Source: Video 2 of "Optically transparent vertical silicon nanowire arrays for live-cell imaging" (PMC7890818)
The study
The authors make arrays of vertical silicon nanowires, transfer them from opaque silicon onto transparent glass, and use time-lapse microscopy to compare living cells on nanowires with cells on flat glass.

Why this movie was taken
It is the nanowire example; a companion movie shows the same cell type on flat glass as the control. The cells are MDA-MB-231 human breast cancer cells, with no genetic modification or drug treatment mentioned. Imaging is label-free phase contrast, so grey levels reflect optical differences and no fluorescent marker is present. Single panel. The nanowire pattern was designed from 200 nm circles at 1 µm pitch; a fine regular dot texture in the background is the nanowire array. The field is 215 × 162 µm. There are 261 frames; no clock is seen in the frames supplied, and the frame interval and total duration of this file are not stated (the paper's cell measurements are averaged over 24 h).

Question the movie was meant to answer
How do living cells look and behave over time on a vertical nanowire surface, in terms of shape, spreading, movement and division?

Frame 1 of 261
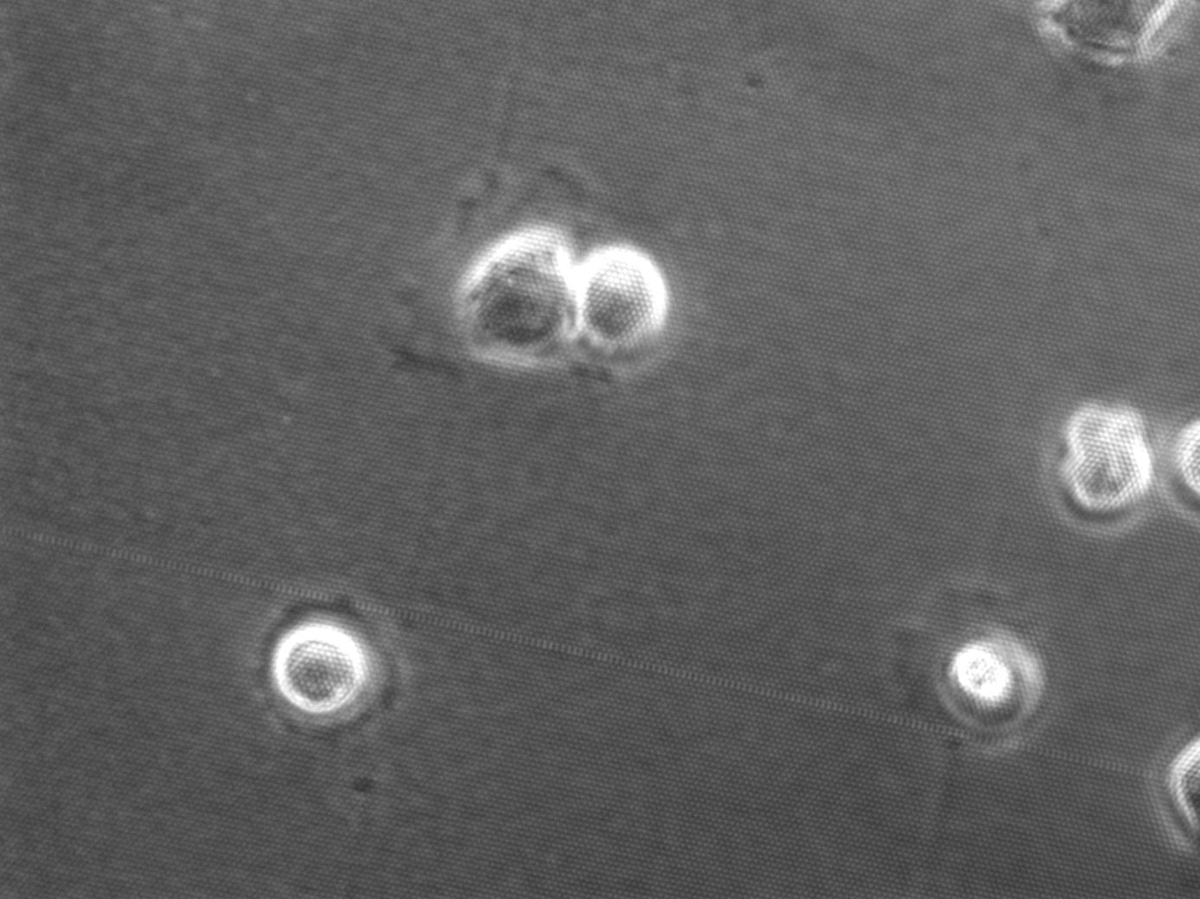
These MDA-MB-231 cells, a mesenchymal-like, invasive breast cancer line, are meeting a floor of vertical silicon nanowires instead of flat glass. On ordinary substrates such cells attach through integrins, push out lamellipodia by actin polymerisation and pull themselves along with actomyosin. They round up when adhesion is weak, during mitosis or when dying. The nanowires may limit the area available for adhesion or indent the basal membrane, so the movie tests whether cells can still spread, migrate and divide here.

At the start, most cells are compact and thick rather than spread: several are nearly spherical, roughly 15 µm across, with the strong halo that phase contrast gives tall, rounded cells. That fits early or weak attachment, though a single frame cannot exclude mitosis in any one of them. In the central pair, one cell is larger, darker inside and less regular, suggesting it has flattened more than its round neighbour; they may be recent sisters or simply touching. Faint texture around the pair could be thin protrusions or residue. Elsewhere, one cell has a lobed outline, perhaps from cortical blebbing, and another has a small, very refractile body inside a paler rim, whose health remains uncertain. Overall, the population is sparse, leaving ample free substrate.

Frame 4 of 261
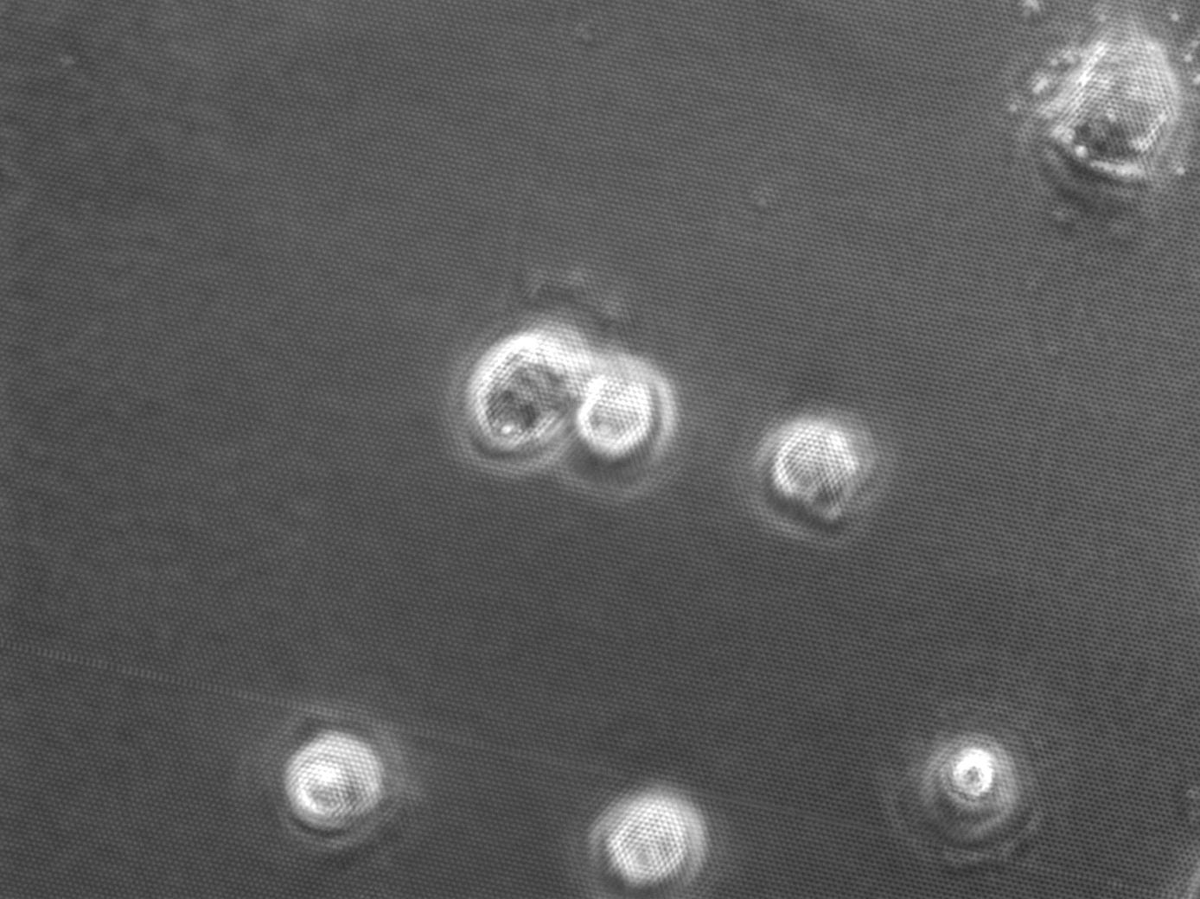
The population is splitting by how firmly its cells hold the nanowires. The central pair, the lower-left round cell and the small refractile cell all keep their place once the shift of the whole field is subtracted, so they are probably anchored through integrins. Two other round cells instead travel tens of micrometres across the array in the same general direction. They have no visible leading lamella, so they are more likely weakly attached and carried by fluid than crawling. If one of them is the earlier lobed cell, its change from lobed to rounded suggests transient blebbing.

In the pair, the larger cell goes from angular to elongated to more compact, as expected if its actomyosin cortex is remodelling while it tests the substrate, though a focus change exaggerates the last step. Faint, changing edges around the pair and lower-left cell favour thin protrusions over residue. No division is seen.

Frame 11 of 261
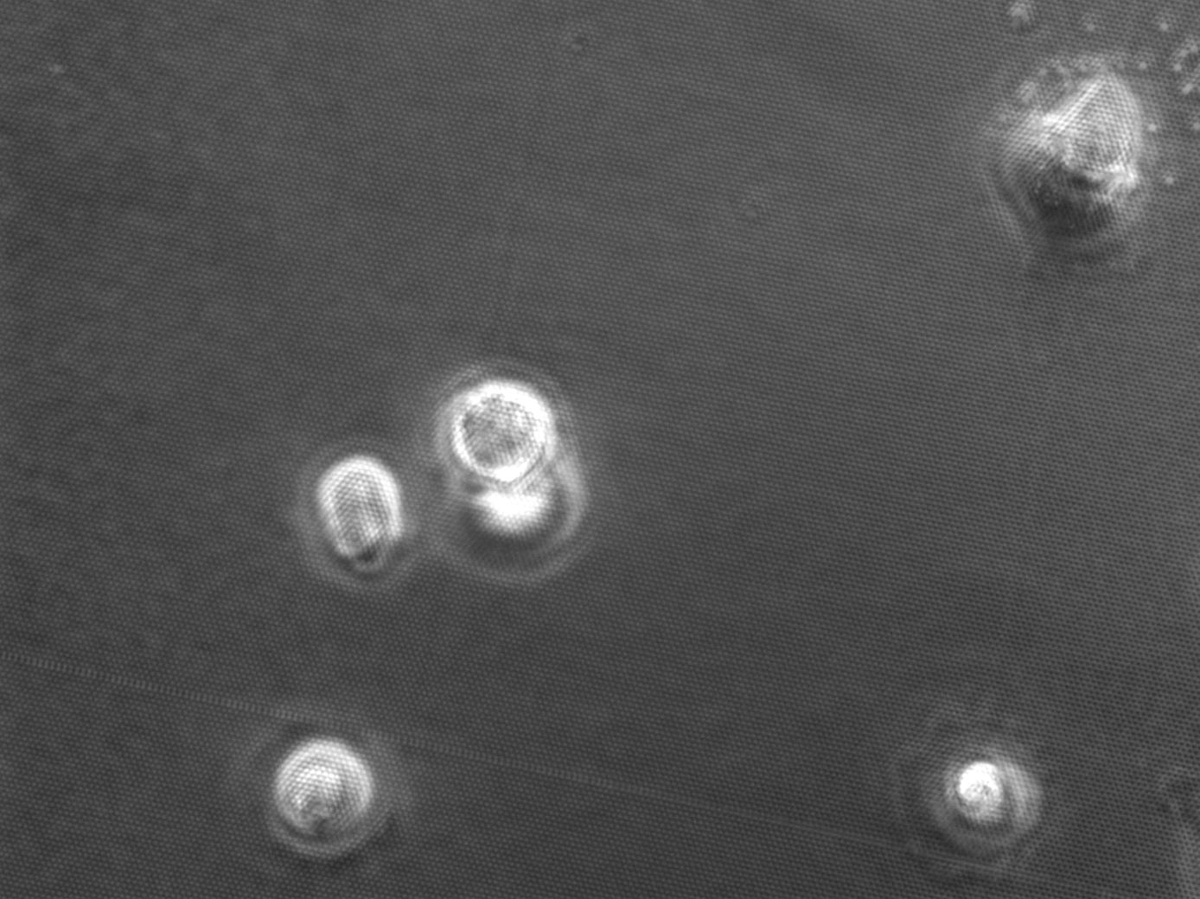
Adhesion is still weak for most cells, and the attachment that does form is partly cell to cell. The smooth round drifter passes close to the lower-left cell without stopping and leaves the field, as expected of an unanchored cell carried by flow. The second drifter touches the central pair and, most likely the same cell, is then seen on their other side. It bulges on one side, probably as actomyosin pressure pushes out blebs, and is now oval and slowing, perhaps beginning to grip.

The pair stays together while its smaller, brighter cell swings about 25 µm around the larger one and partly overlaps it. Its blurred, bright outline suggests that it has lifted above the floor, held mainly by its neighbour. The larger cell moves only about 8 µm relative to the stationary lower-left cell, so it probably has some grip, but I was wrong to call both cells anchored to the nanowires.

The upper-right cell extends a phase-dark zone toward open substrate, the best hint so far of spreading by a lamella. No division is evident.

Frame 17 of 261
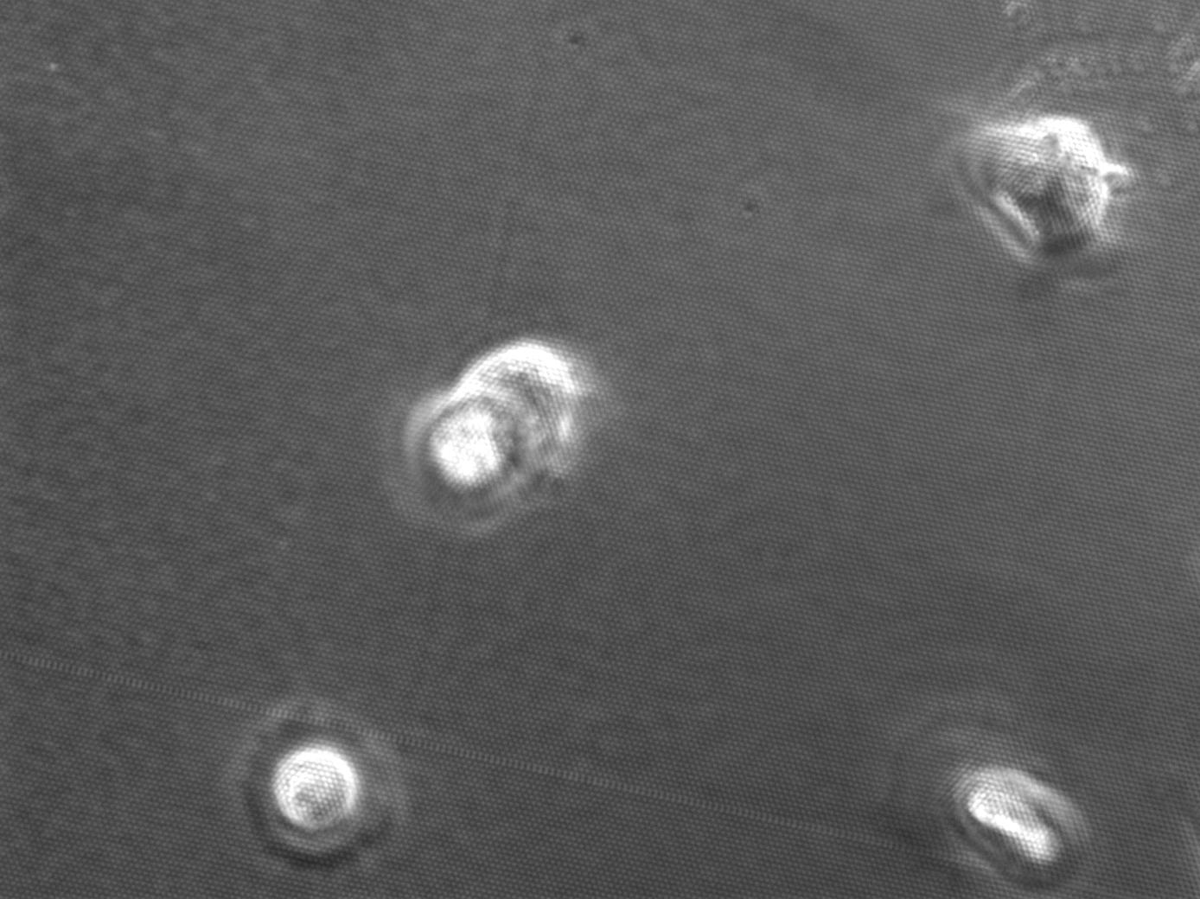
The cells are diverging: two now show active shape change, while others still cannot hold the nanowires. The small refractile cell at the lower right elongates early and stays a roughly 25 µm spindle whose long axis swings, while keeping its place. That argues against a dead cell, which I had left open, and suggests actin-driven polarisation around some adhesion. The upper-right cell becomes more angular, with a straight ridge on one side and a short spike on the other, and shifts several micrometres toward the ridge. This fits a front and a trailing attachment, the clearest hint of crawling so far.

The pair keeps turning about its shared contact, separates almost side by side, then overlaps again. Its upper cell puts out faint veils whose direction changes, probably ruffles that have not made lasting adhesions. The second drifter was not gripping as I suggested: it moves away and leaves the field, briefly pointed. The lower-left cell stays round, and no cell divides.

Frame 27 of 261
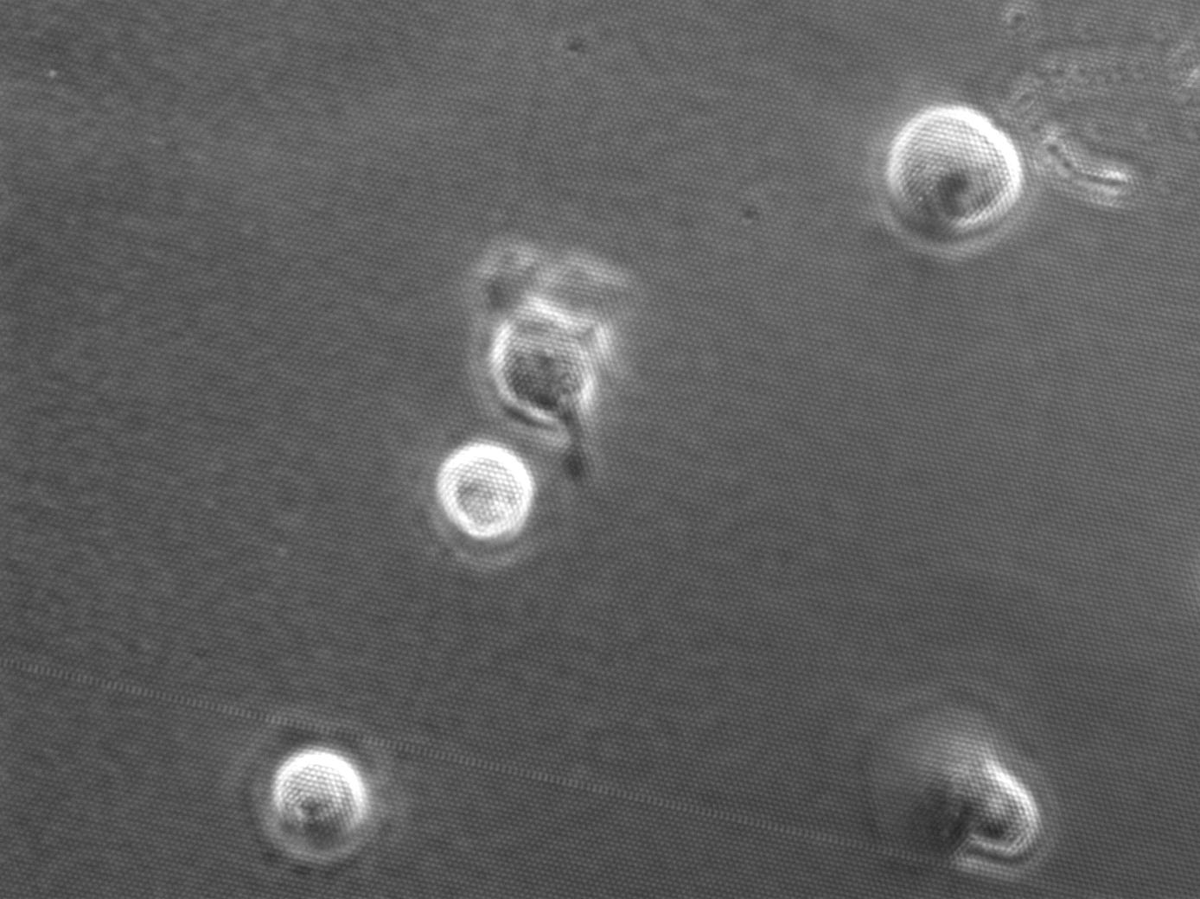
The nanowires can now clearly support polarised spreading, yet another cell lets go of them. In the central pair, the upper cell throws out a broad, frilly veil away from its round neighbour and draws its opposite side into a tail that narrows to a thin stalk. Its body advances only a few micrometres, but the contact between the two cells opens while the round cell stays put. Probably Arp2/3-driven actin ruffles at the front work against actomyosin contraction at the rear, so these protrusions are more productive than the earlier shifting veils.

The upper-right cell first tapers toward its trailing spike, then rounds into a smooth sphere about 23 µm wide, displaced roughly 17 µm, leaving the spike on the array as a separate remnant. That supports a real rear attachment. Its large size makes mitotic rounding plausible, but loss of adhesion fits too; no division is visible.

The lower-right spindle shortens into a crescent beside a dark, blurred zone, possibly a new lamella. The lower-left cell remains round.

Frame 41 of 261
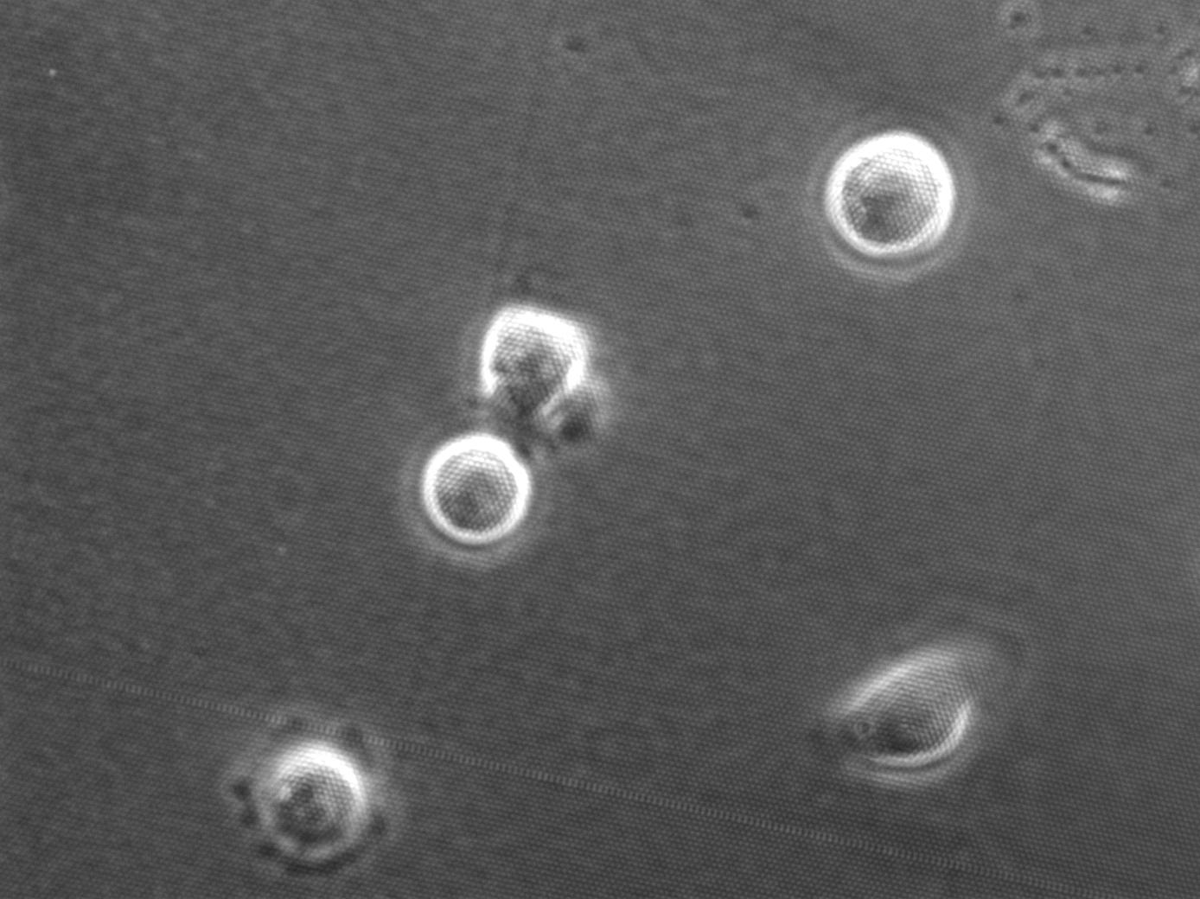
The nanowires let these cells protrude, but most protrusions do not become stable attachments. The central pair's upper cell stretches into a bipolar shape, with a veil at one end and a tail with a side spike at the other, then collapses to nearly round in a single frame step. It next pushes a dark lobe against its round neighbour, switches to a veil on the far side, then returns to protruding toward the neighbour, ending almost touching it with little net travel. Contractile recoil has probably outpaced adhesion, erasing the polarity. The round neighbour is loosely held too: after the lobe reaches it, it slides about 10 µm aside, turns briefly oval and comes back within a few frames.

The lower-right cell does better: its body moves roughly 15–20 µm into the dark zone seen earlier, supporting a lamella there, and becomes a teardrop with a swinging veil, so crawling is likely.

The upper-right cell briefly becomes pointed before rounding again and shifting further from its remnant. That weakens my suggestion of mitotic rounding at frame 27; the later smooth sphere could still be mitotic, but shows no furrow. The lower-left cell develops small dark knobs around its rim, probably the first radial protrusions of spreading, though sharper focus near the substrate may accentuate them.

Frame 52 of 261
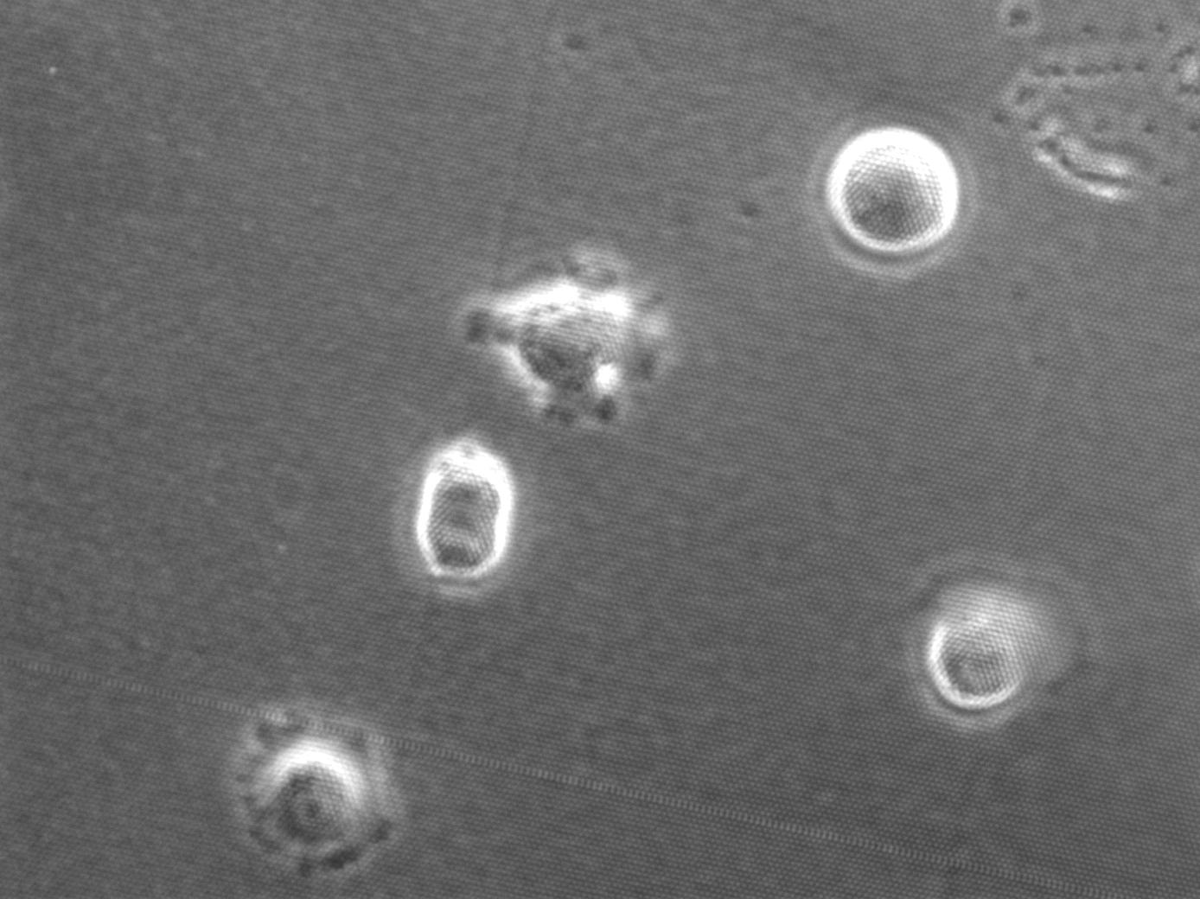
The lower-right cell now completes a convincing crawling step on the nanowires. Its broad lamella stays ahead while its rear draws out into a tapered tail; the tail then retracts abruptly and the body rounds up behind the lamella, about 16 µm forward. Rear adhesions have probably yielded to actomyosin tension while the front held.

The pair's long-rounded lower cell, a sphere for most of this interval, suddenly elongates to about 25 by 17 µm, with a small bulge at one pole and a pale band inside. Anaphase elongation is a serious possibility, but no furrow or separated chromosomes are clear, so a first polarised spreading attempt remains open.

Its partner sends a veil away from it, separates except for a thin strand that is later gone, then protrudes on several sides without a single front. The lower-left cell's knobs multiply into a fuller fringe, supporting early radial spreading. The upper-right sphere remains unchanged, with no sign of division.

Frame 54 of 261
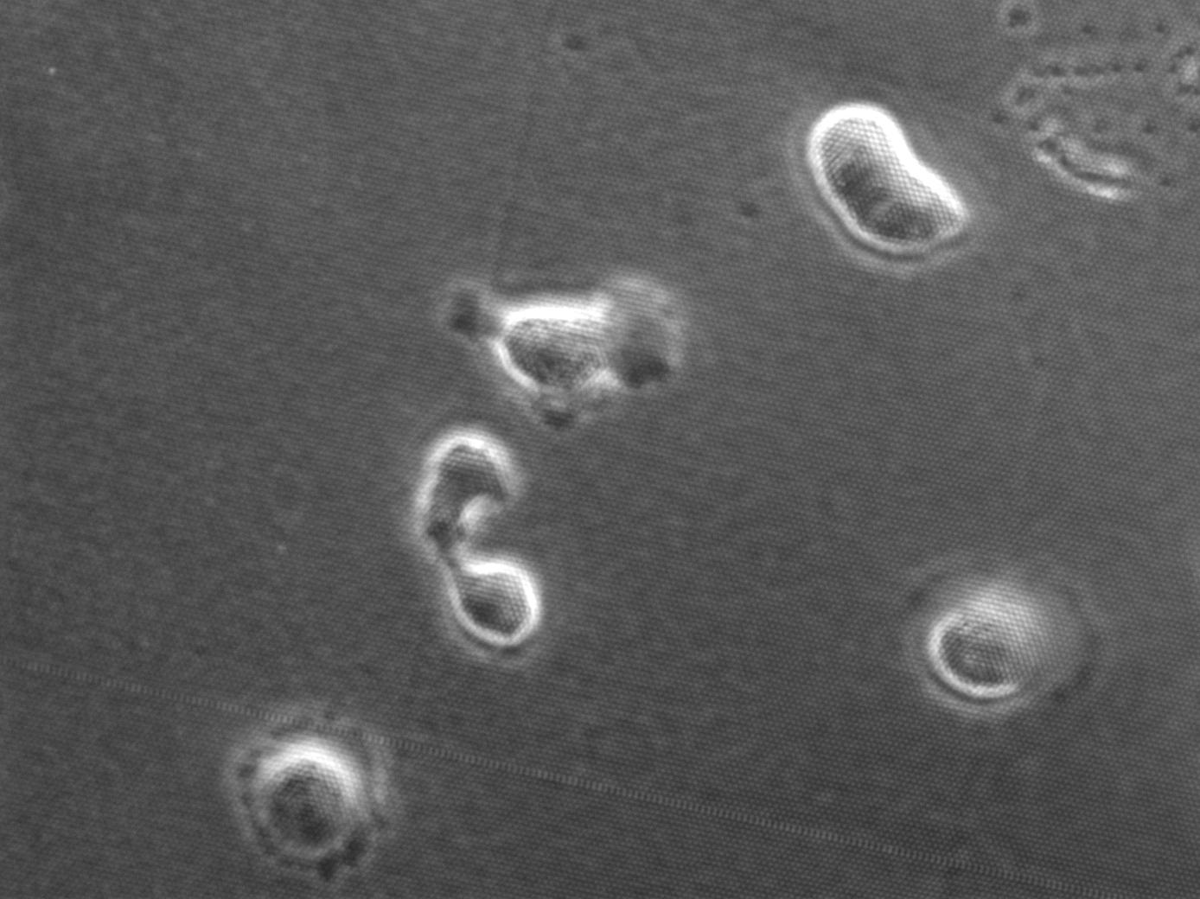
The nanowires do not prevent division: the pair's lower cell completes furrowing, the first clear division here. Its elongated body becomes two similar rounded daughters, each about 13 µm across, joined at a narrow waist within one frame, which settles the question left at frame 52 in favour of anaphase elongation. An actomyosin ring probably closed between the separating chromosomes. The daughters then lengthen and bend, the upper one curling, while a thin neck still links them, probably the intercellular bridge, so abscission is not shown. Knobbly edges at the lower daughter's outer pole suggest brief cortical blebbing.

The upper-right sphere turns oval, then kidney-shaped and about 33 µm long, with an indentation on one side only. That strengthens mitosis, perhaps anaphase with an asymmetric furrow, but a polarising interphase cell could look similar until two daughters appear.

The dividing cell's neighbour consolidates its scattered protrusions into a broad veil opposite a small persistent foot, regaining polarity. The other two cells keep their lamella or fringe.

